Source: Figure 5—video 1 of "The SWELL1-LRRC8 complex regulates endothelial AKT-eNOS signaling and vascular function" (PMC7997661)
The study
The authors deplete LRRC8A, a component of the volume-regulated anion channel, in cultured human umbilical vein endothelial cells (HUVECs) and delete it in mouse endothelium, and test what it does in cell signalling, responses to mechanical stimuli and blood vessel function.

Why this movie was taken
It is a control recording from the laminar flow experiments. The HUVECs were transfected with a non-targeting siRNA (siScr), so LRRC8A is not targeted; other movies show cells given siRNA against LRRC8A. Cells were grown in a flow slide and exposed to constant laminar flow at 15 dynes/cm2, running from left to right. Single-panel bright field time-lapse with no fluorescent marker, taken in a microscope stage incubator, one image every 20 min over 24 h. A timepoint number is printed at top left (1 in the first frame, 73 in the last). The scale bar at bottom left appears to read 275 µm.

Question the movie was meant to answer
Do control endothelial cells change their shape, orientation or movement during 24 h of laminar flow, and if so how and when?

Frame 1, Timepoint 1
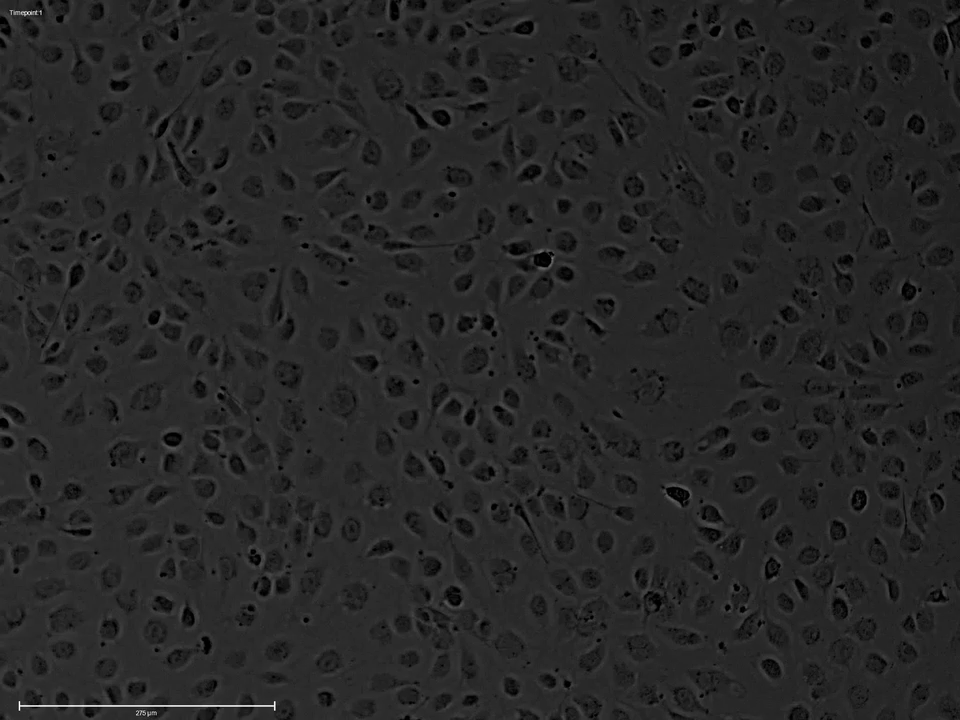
These HUVECs form the kind of single-cell sheet that lines a blood vessel, held to the slide by integrin adhesions and to one another by VE-cadherin junctions. In other work, endothelial cells sense the drag of flowing blood through junctional complexes (PECAM-1, VE-cadherin, VEGF receptors), ion channels and the glycocalyx. Signalling through Src, PI3K–Akt–eNOS and Rho GTPases then rebuilds actin and adhesions, and under sustained laminar shear the cells usually elongate and align with the stream over many hours. LRRC8A, a subunit of the volume-regulated anion channel, is being tested as part of this mechanical signalling. These siScr cells are not depleted of it, so they set the reference response to 15 dynes/cm2.

At the outset the sheet has no common polarity. Most cells are rounded or polygonal, and the scattered spindle cells extend their long processes in many directions rather than along the flow axis. The cells are dense but unevenly packed. The dark bodies are probably nuclei with thick perinuclear cytoplasm, while the thin lamellae between them give almost no contrast, so apparent gaps need not be bare substrate. A few compact, dark, rounded cells could be dividing, dying or loosely attached; one still frame cannot separate these.

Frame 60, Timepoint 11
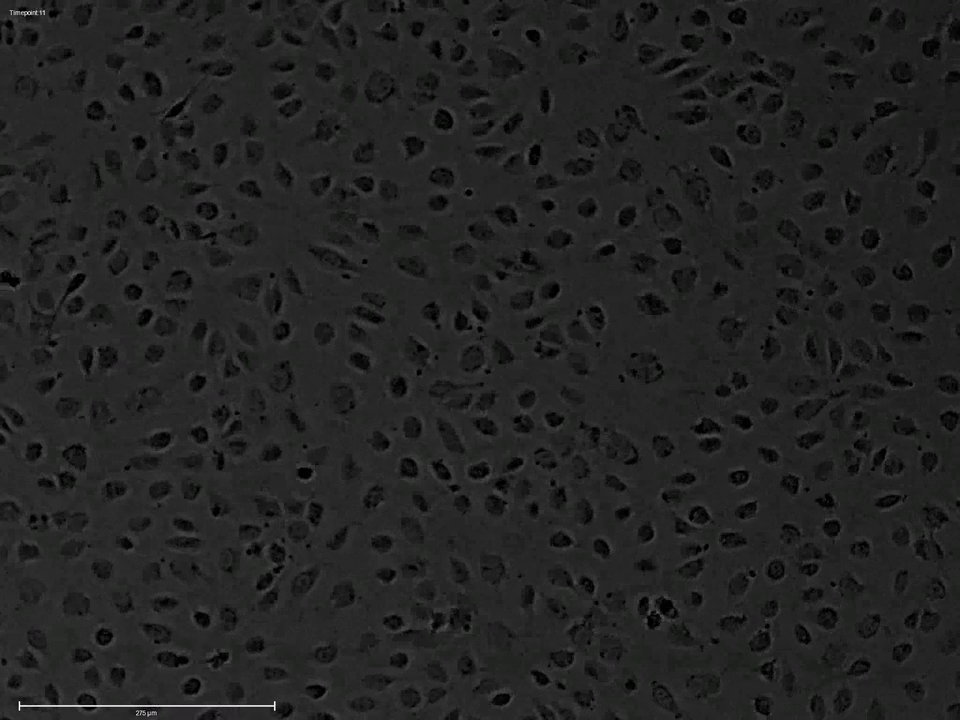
Over roughly the first 3 h 20 min of recorded flow, the HUVECs remodel individually, and only a weak common axis appears. Many spindle cells have withdrawn their long processes, some within the first hour or so and one long, nearly flow-parallel process only later. The cell bodies left behind are no more elongated than at the start, but about 44% of the elongated ones now lie within 30° of the flow, against about a third at first. The bias is small, so most directions are still represented.

Retraction probably reflects early shear signalling: in other endothelial work, flow onset rapidly alters Rho-family GTPase activity, actomyosin tension and adhesion turnover. Ongoing settling or ordinary migration could also contribute, since there is no static control here.

The sheet holds against the drag. Over a third of the cells that can be followed shift by less than 5 µm, including several large, flat ones; the typical cell ends about 5 µm upstream, none of it collective downstream movement. Fuller alignment therefore needs slower cytoskeletal reorganisation rather than passive deformation by the stream.

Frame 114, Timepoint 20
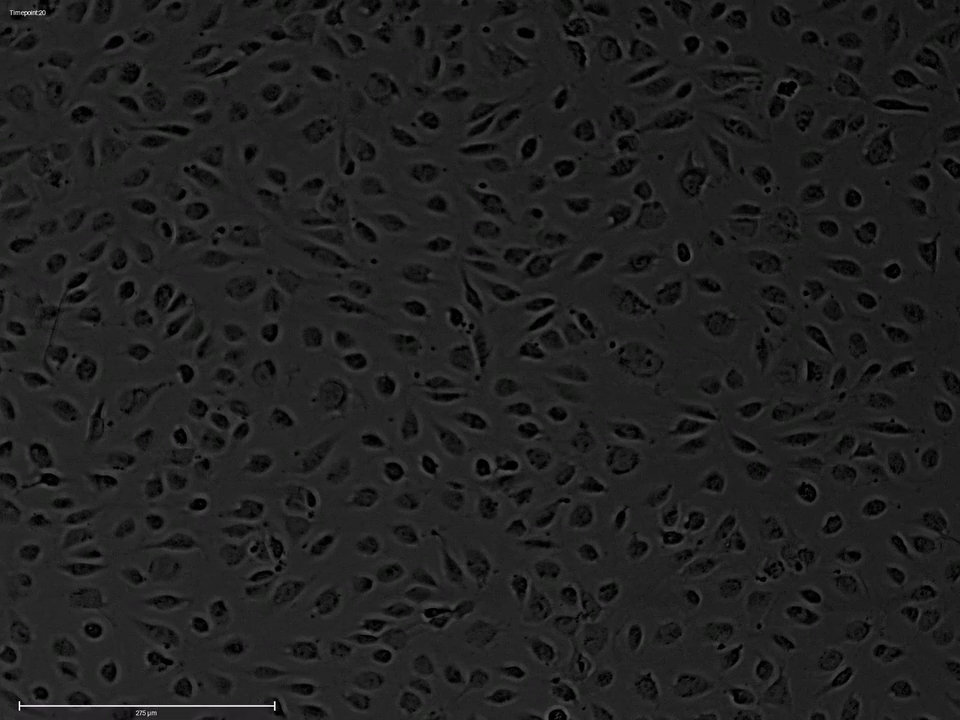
The HUVECs are now moving from compact shapes into active elongation, and a shared axis emerges at the same time. Over these 3 h many polygonal bodies become lens-shaped with tapered ends, and some cells push out new processes; one flat cell extends and keeps a long process toward a neighbour. The earlier retraction was therefore not a lasting loss of protrusions. By 6 h 20 min about 55% of elongated bodies lie within 30° of the flow, and the bias is present upstream and downstream alike, although oblique and perpendicular cells remain common.

Elongation and orientation thus advance together. Probably each cell is assembling actin bundles and repositioning its adhesions, with shear-biased junctional and Rho-family signalling favouring one direction; ordinary migration or crowding could also contribute.

The cells also begin to creep against the flow: the typical one moves about 10 µm upstream in 3 h while immobile debris stays put, so this is migration rather than a moving stage. A few cells lose their shape, round or break up, and one of these disappears, probably dying or detaching.

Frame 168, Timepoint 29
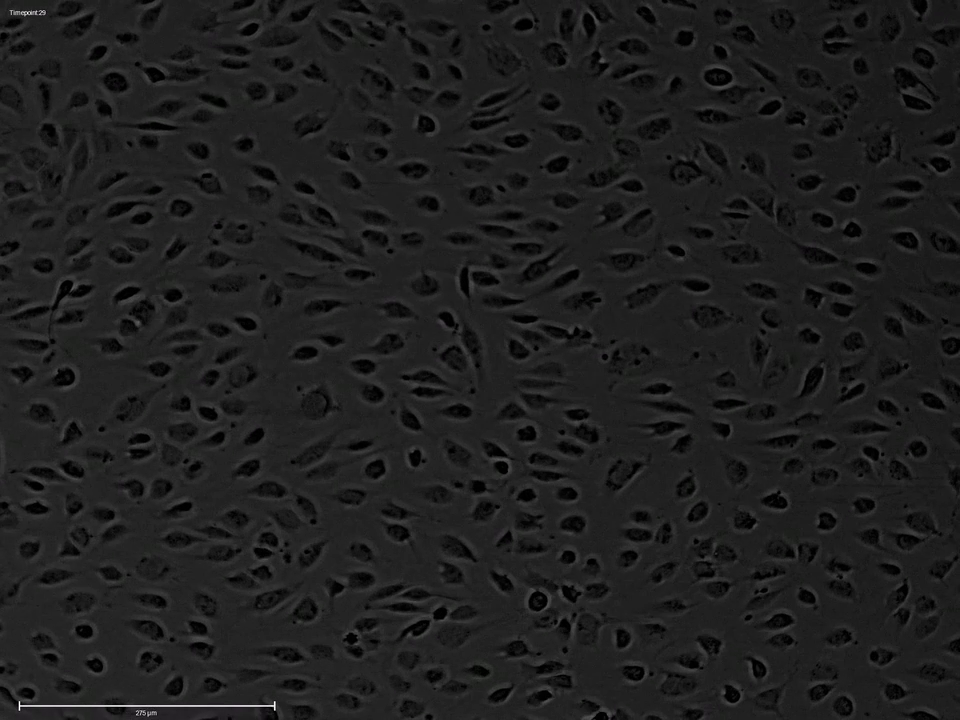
The HUVECs are now committing to the flow axis: by about 9 h 20 min roughly three quarters of the elongated cells lie within 30° of the stream, up from just over half 3 h earlier. The bias runs through upstream, central and downstream cells alike, so the cue acts on the whole sheet. In one upstream cluster, cells that had lengthened obliquely in a fan shorten midway through the interval, and flow-parallel bodies occupy that site by its end. This suggests that cells give up one axis and build another, rather than being bent by the drag.

Probably, shear-biased Rho-family signalling favours actin bundles and adhesions along the flow while off-axis ones turn over; neighbours jostling through their junctions could also contribute. Resistance is local: a central spindle and an upstream cell with a long process remain nearly perpendicular, and compact cells persist among the aligned ones.

Meanwhile most cells crawl upstream, typically about 13 µm in 3 h, though some barely move. In other work, HUVECs at comparable shear place their Golgi and centrosome on the upstream side of the nucleus (PMC3798183), a polarity that could direct such crawling.

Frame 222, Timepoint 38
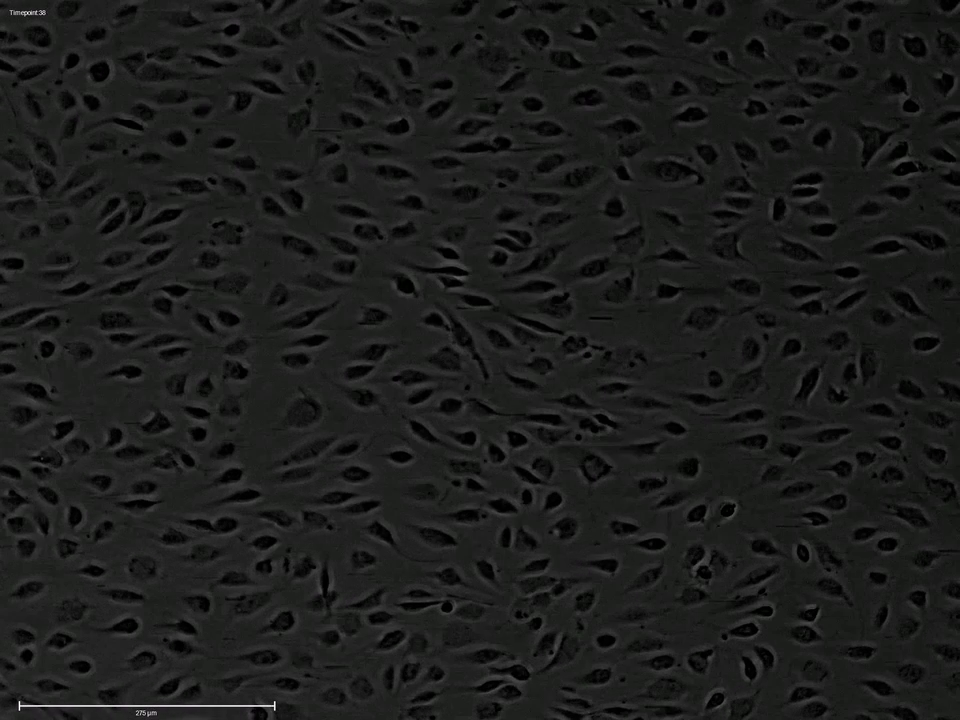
The HUVECs have nearly finished choosing their axis: at 12 h 20 min about 80% of elongated cells lie within 30° of the flow, only slightly more than 3 h ago, and this holds across the sheet. Bodies also lengthen, to a typical length about 2.2 times their width. I judge this from cell bodies, since some thin horizontal streaks are image artefacts.

Exceptions keep remodelling. The upstream cell with the long perpendicular process progressively withdraws it and becomes compact, probably as off-axis adhesions release and actomyosin pulls in the tail. The central spindle stays oblique, and a new perpendicular spindle appears among cells far from it, so the bias is probabilistic.

One flat upstream cell contracts abruptly into a dark, angular body, sheds fragments and is gone within about an hour, which points to death and detachment; its neighbours have not yet closed over the site.

Upstream crawling is now close to its fastest, near 6 µm per hour. About two thirds of the cells that can be followed move more than 10 µm against the flow in 3 h. Anchorage is thus dynamic: cells move upstream while gripping the substrate.

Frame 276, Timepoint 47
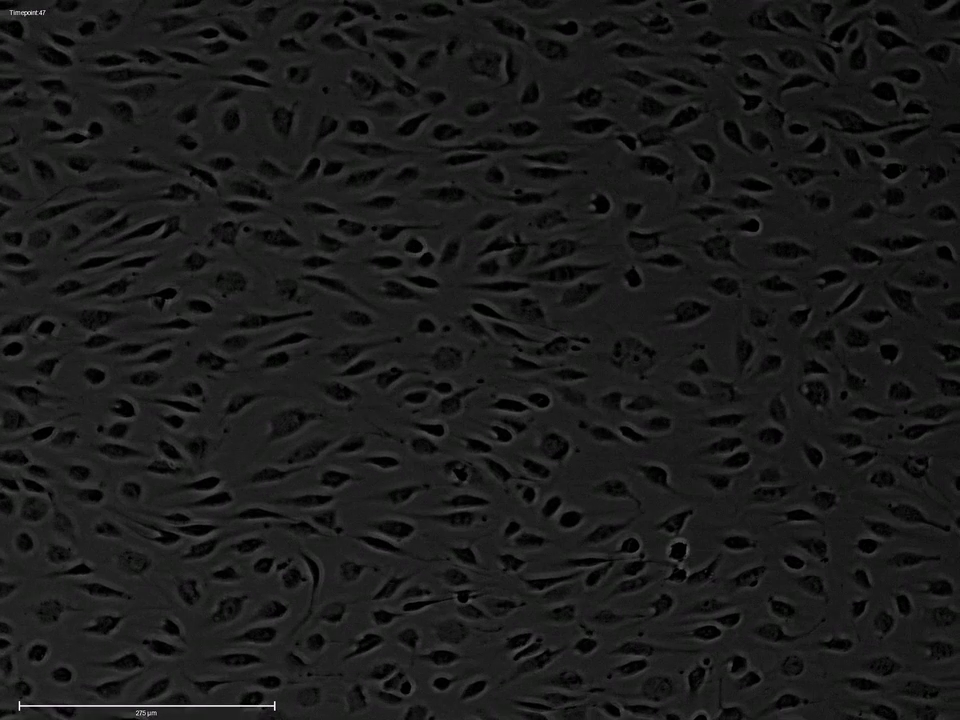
The HUVECs hold the axis they have chosen and keep crawling: at 15 h 20 min about 80% of elongated cells lie near the flow direction, as 3 h earlier, and typical elongation is also unchanged. Compact and off-axis cells remain scattered through the aligned sheet. The motion goes on, with the typical cell advancing about 18 µm upstream in 3 h. Direction of shape and direction of travel are therefore sustained together, probably by the same front–rear polarity.

Two off-axis cells show different outcomes. The central oblique spindle shortens within about an hour, then rounds into a sharply outlined body that stays spherical for roughly an hour and is gone by the end. Retraction probably reflects adhesion release and cortical tension; no daughters occupy the site, so the rounded cell probably lost its grip and was carried off, although it may have been entering mitosis. The perpendicular spindle in the lower upstream part of the sheet instead persists, lengthening and bowing around its neighbours, perhaps because their contacts and its own adhesions constrain it against the flow cue.

Some large flat cells barely shift while others pass them, so speed differs between neighbours.

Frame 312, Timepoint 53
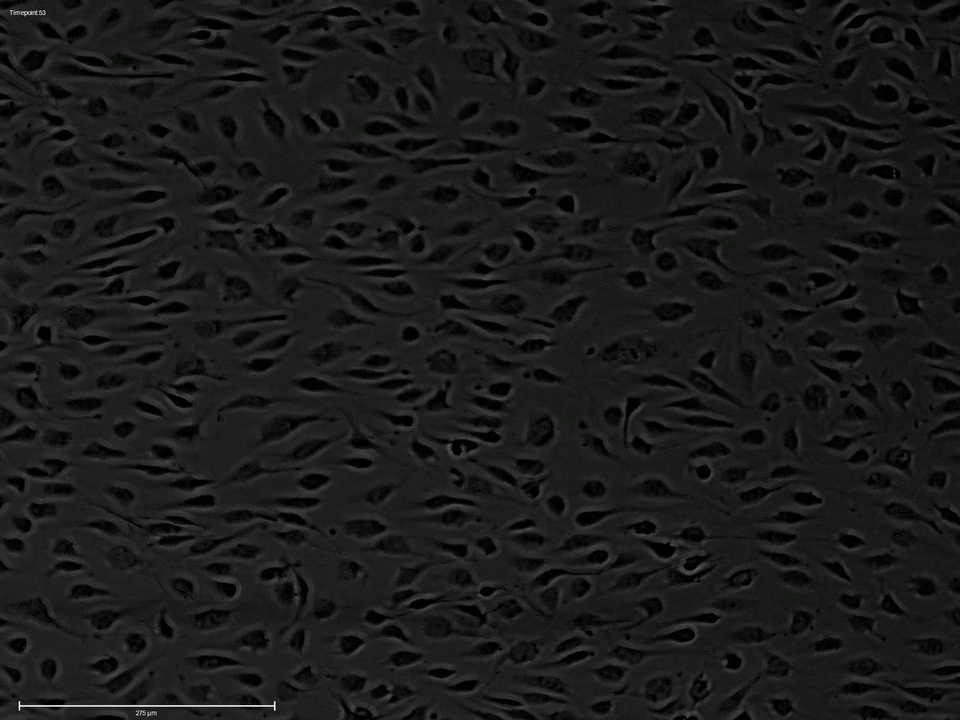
The HUVECs maintain flow-parallel order at 17 h 20 min, while individual cells still lengthen and change axis within it. Just downstream of centre, several compact cells become a group of tapered bodies lying near the stream. A large, broad cell beside them holds its place yet grows longer along the flow and narrower across it. Elongation therefore does not require a cell to leave its site; it probably reorganises actin and adhesions beneath a stationary body.

The bowed perpendicular spindle in the lower upstream part keeps its length for most of the interval, then shortens late, probably as adhesions at its tail release, so its resistance was delayed rather than permanent. Exceptions still arise: steep spindles appear near the new tapered group and farther downstream, where crowding or contacts may outweigh the flow cue.

Upstream movement remains widespread. The typical cell advances about 12 µm in 2 h and more than half exceed 10 µm, whereas about a fifth stay within 5 µm and a few move downstream. Neighbours are therefore sliding past one another, so junctions between them must be remodelled if the sheet is to stay continuous.

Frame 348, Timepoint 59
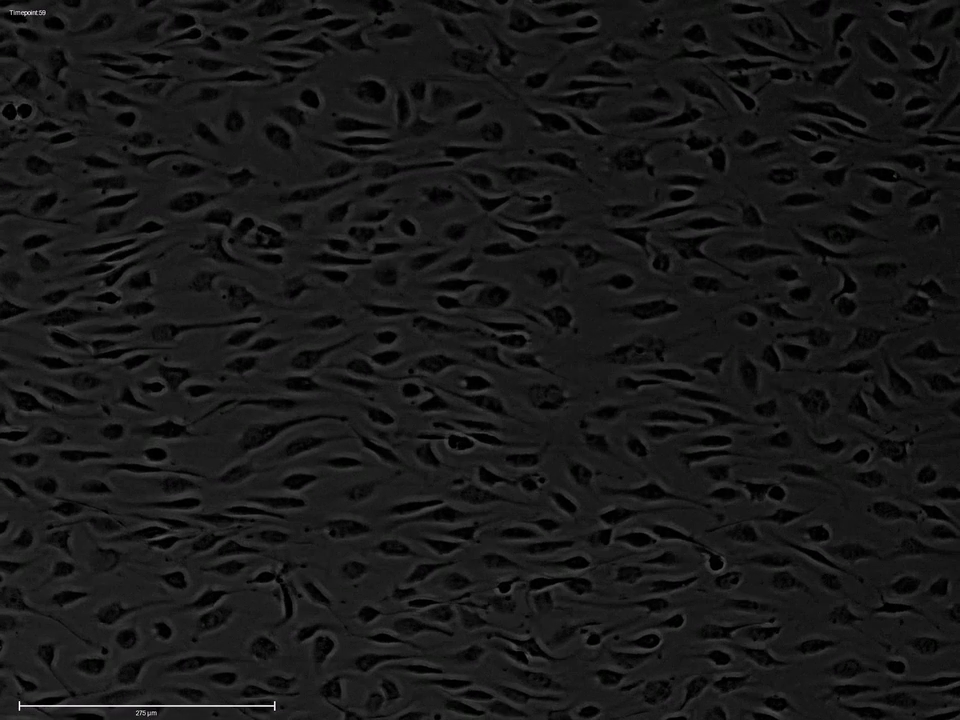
The HUVECs are lengthening further within an established axis, to a typical length about 2.6 times their width, while their upstream crawling continues. By 19 h 20 min the typical cell has advanced about 10 µm in 2 h, somewhat slower than before, and fast and slow cells differ widely. One flat upstream cell is among the fastest: its body covers about 50 µm while the tip of its flow-parallel process follows more slowly, so the process lengthens. That process is therefore probably a trailing tail still held by adhesions, with Rac-driven protrusion at the upstream front. Debris on the substrate stays put, so the stage is not moving. Other work also finds HUVEC polarity, and endothelial migration, directed against flow (PMC3798183, PMC4798962).

Downstream of centre, the steep spindle beside the aligned group loses its long shape within about an hour, and more tapered cells lie along the stream there. Oval, off-axis cells persist in places.

Near the upstream edge, one cell stays rounded for about an hour, then two round bodies lie side by side: probably mitosis, so some cells still proliferate under shear.

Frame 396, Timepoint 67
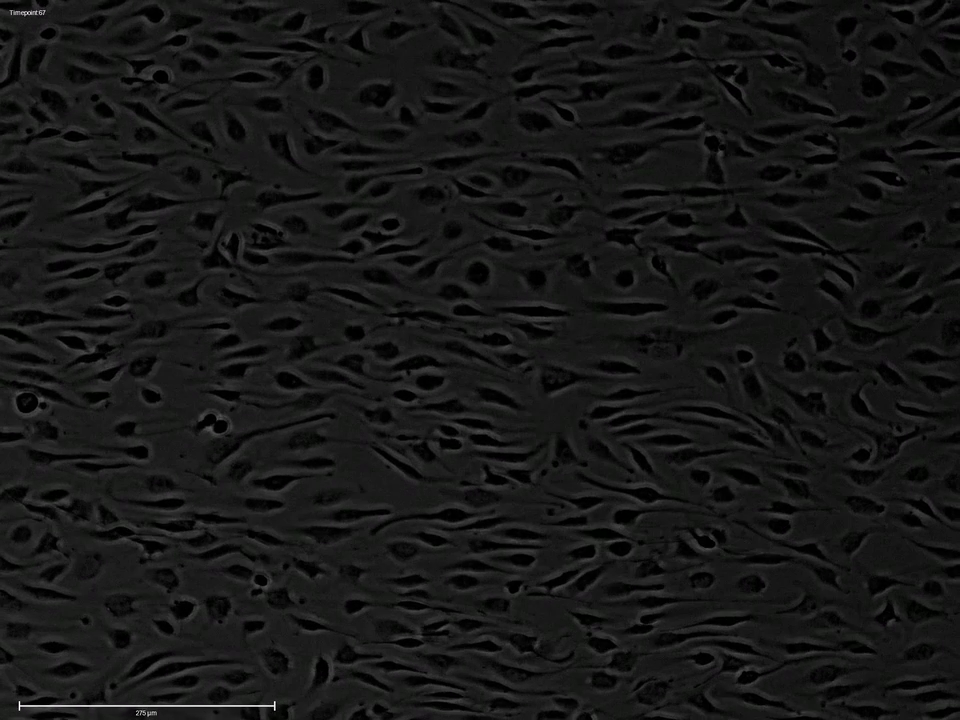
The HUVECs hold and extend their flow-parallel order at 22 h while crawling and dividing continue. Just downstream of centre, the aligned group becomes a longer array of slender, tapered cells, although steep spindles remain farther downstream and some mid-field cells stay compact.

The upstream crawler slows: its body gains only about 15 µm while its long process thins and shortens by roughly 30 µm. This supports a trailing tail, probably shortening as rear adhesions release. A neighbouring flat cell's body advances upstream nearly 40 µm, its tail tip lagging.

Near these crawlers, one cell rounds up, stays spherical for about an hour, then becomes two adjoining bodies: very probably mitosis. Meanwhile it shifts some 40 µm downstream, perhaps because the drag displaces a cell whose adhesions are reduced. The earlier round pair begins flattening within about 40 min, as daughters would, strengthening that interpretation. Another rounded cell near the upstream edge could be entering division.

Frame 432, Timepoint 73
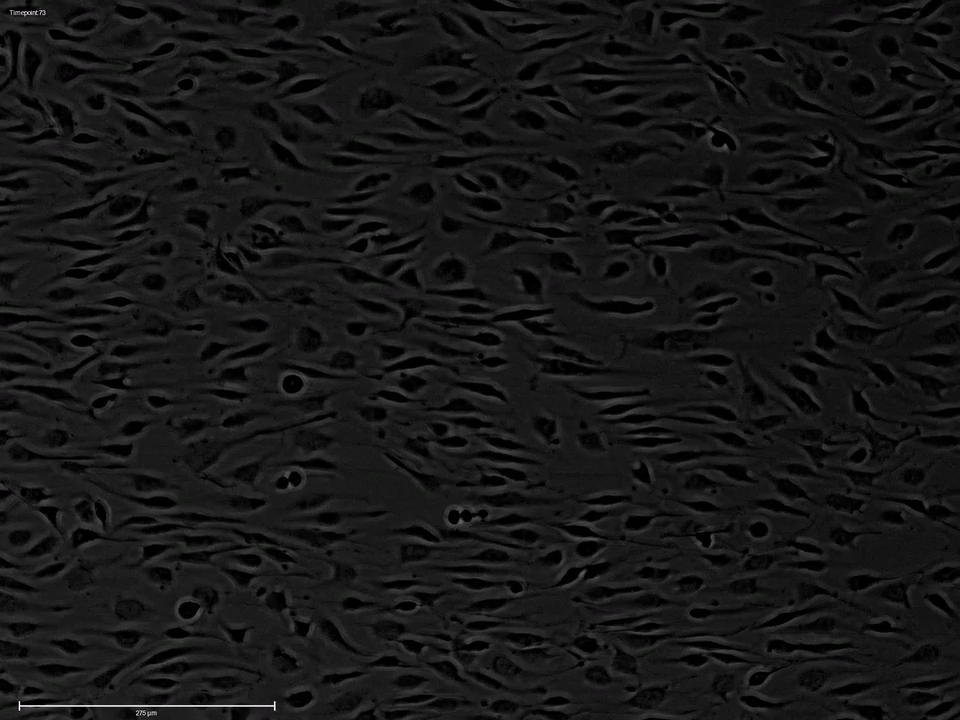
The HUVECs end the 24 h strongly aligned, with about 87% of elongated cells within 30° of the flow and a typical length about three times their width, but the sheet still loses and makes cells. Just downstream of centre, a broad triangular cell draws out along the stream beside an array of slender cells. Steep or compact cells persist nearby.

Several aligned cells give up that shape and round. One becomes two bodies about 40 min after rounding. Another stays round for about an hour with a faint cross-flow band, perhaps its metaphase plate, then separates into two bodies lined up along the flow; a small third body beside them is a fragment that was already there. Both are very probably mitoses. Another aligned cell, downstream, rounds and is gone within the hour, and the rounded upstream-edge cell vanishes between two images, neither leaving daughters. Rounding under shear thus probably risks detachment.

Upstream crawling has slowed sheet-wide to about 2 µm per hour, and the fast upstream cell gains only about 15 µm with its tail tip almost fixed. Control cells therefore align within about 10 to 12 h, keep elongating, and crawl upstream for most of the recording; without a static control, flow's exact contribution stays inferred.

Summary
HUVECs form an anchored sheet. In other work, endothelial cells sense drag through junctional complexes, channels and the glycocalyx, then use Src, Akt and Rho-family signalling to rebuild actin and adhesions. Here the cells began rounded or polygonal, with scattered spindles lacking a common axis. By about 3 h 20 min many spindles had withdrawn their processes and a weak flow-parallel bias had appeared. Elongated cells lying within 30° of the flow rose from about a third at the start to 55% at 6 h 20 min, 76% at 9 h 20 min and 80% at 12 h 20 min, in all parts of the sheet; the figure then changed little, reaching 87%. Elongation continued longer, from a length about 1.6 times the width to about three times. Off-axis cells shortened, rounded or resisted for hours, so the cells were probably remodelling adhesions and actin rather than being bent by drag. Most cells also crawled upstream, from about 3 h onward, at 5 to 6 µm per hour between roughly 9 and 18 h and slower by the end. Some cells divided and others rounded and disappeared.

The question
Yes: these control cells change shape, orientation and movement. Timepoint 1 shows compact cells without a common axis; timepoint 20 shows elongation and orientation emerging together; timepoints 29 to 38 show sheet-wide alignment close to its final level; timepoint 73 shows slender, flow-parallel cells with steep or compact exceptions. The sheet moves on average against the flow, by roughly 90 µm in 24 h, while debris on the substrate stays put, so this is not stage drift. The movie answers how and when clearly for orientation and shape, and well for average movement, although 20 min intervals and crowding prevent following every cell. A second control recording in the study behaves alike. Without a static control, it cannot prove that flow caused each change, and alone it says nothing about LRRC8A.

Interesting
1. Most cells crawled upstream for much of the recording, some trailing long processes, while others stayed put. I am sure of the movement, less of its cause. Other work finds HUVECs polarised against flow at such shear (PMC3798183). In the study's two LRRC8A-depleted recordings a clear net upstream movement appears only after about 11 h, which suggests, but does not prove, a role for the channel. Tracking more fields, imaging Golgi position and Rac activity, and reversing flow would test this.

2. Aligned cells withdrew their processes and rounded under shear; some became pairs, one of which then flattened, while others vanished without daughters. Division may temporarily erase flow-aligned shape and expose a cell to detachment. Mitosis is very probable for some cells, but a preferred division axis is only a guess. Histone and tubulin reporters, with division angles and cell losses compared against static cells, would test it.

3. Orientation settled by about 12 h, yet elongation kept growing, and off-axis spindles persisted in places. Choosing an axis and lengthening along it may be separable steps, with junctions or crowding holding some cells back. I am fairly sure of the timing, unsure of the mechanism. Following actin and adhesions at different densities, with and without VE-cadherin blockade, would test it.

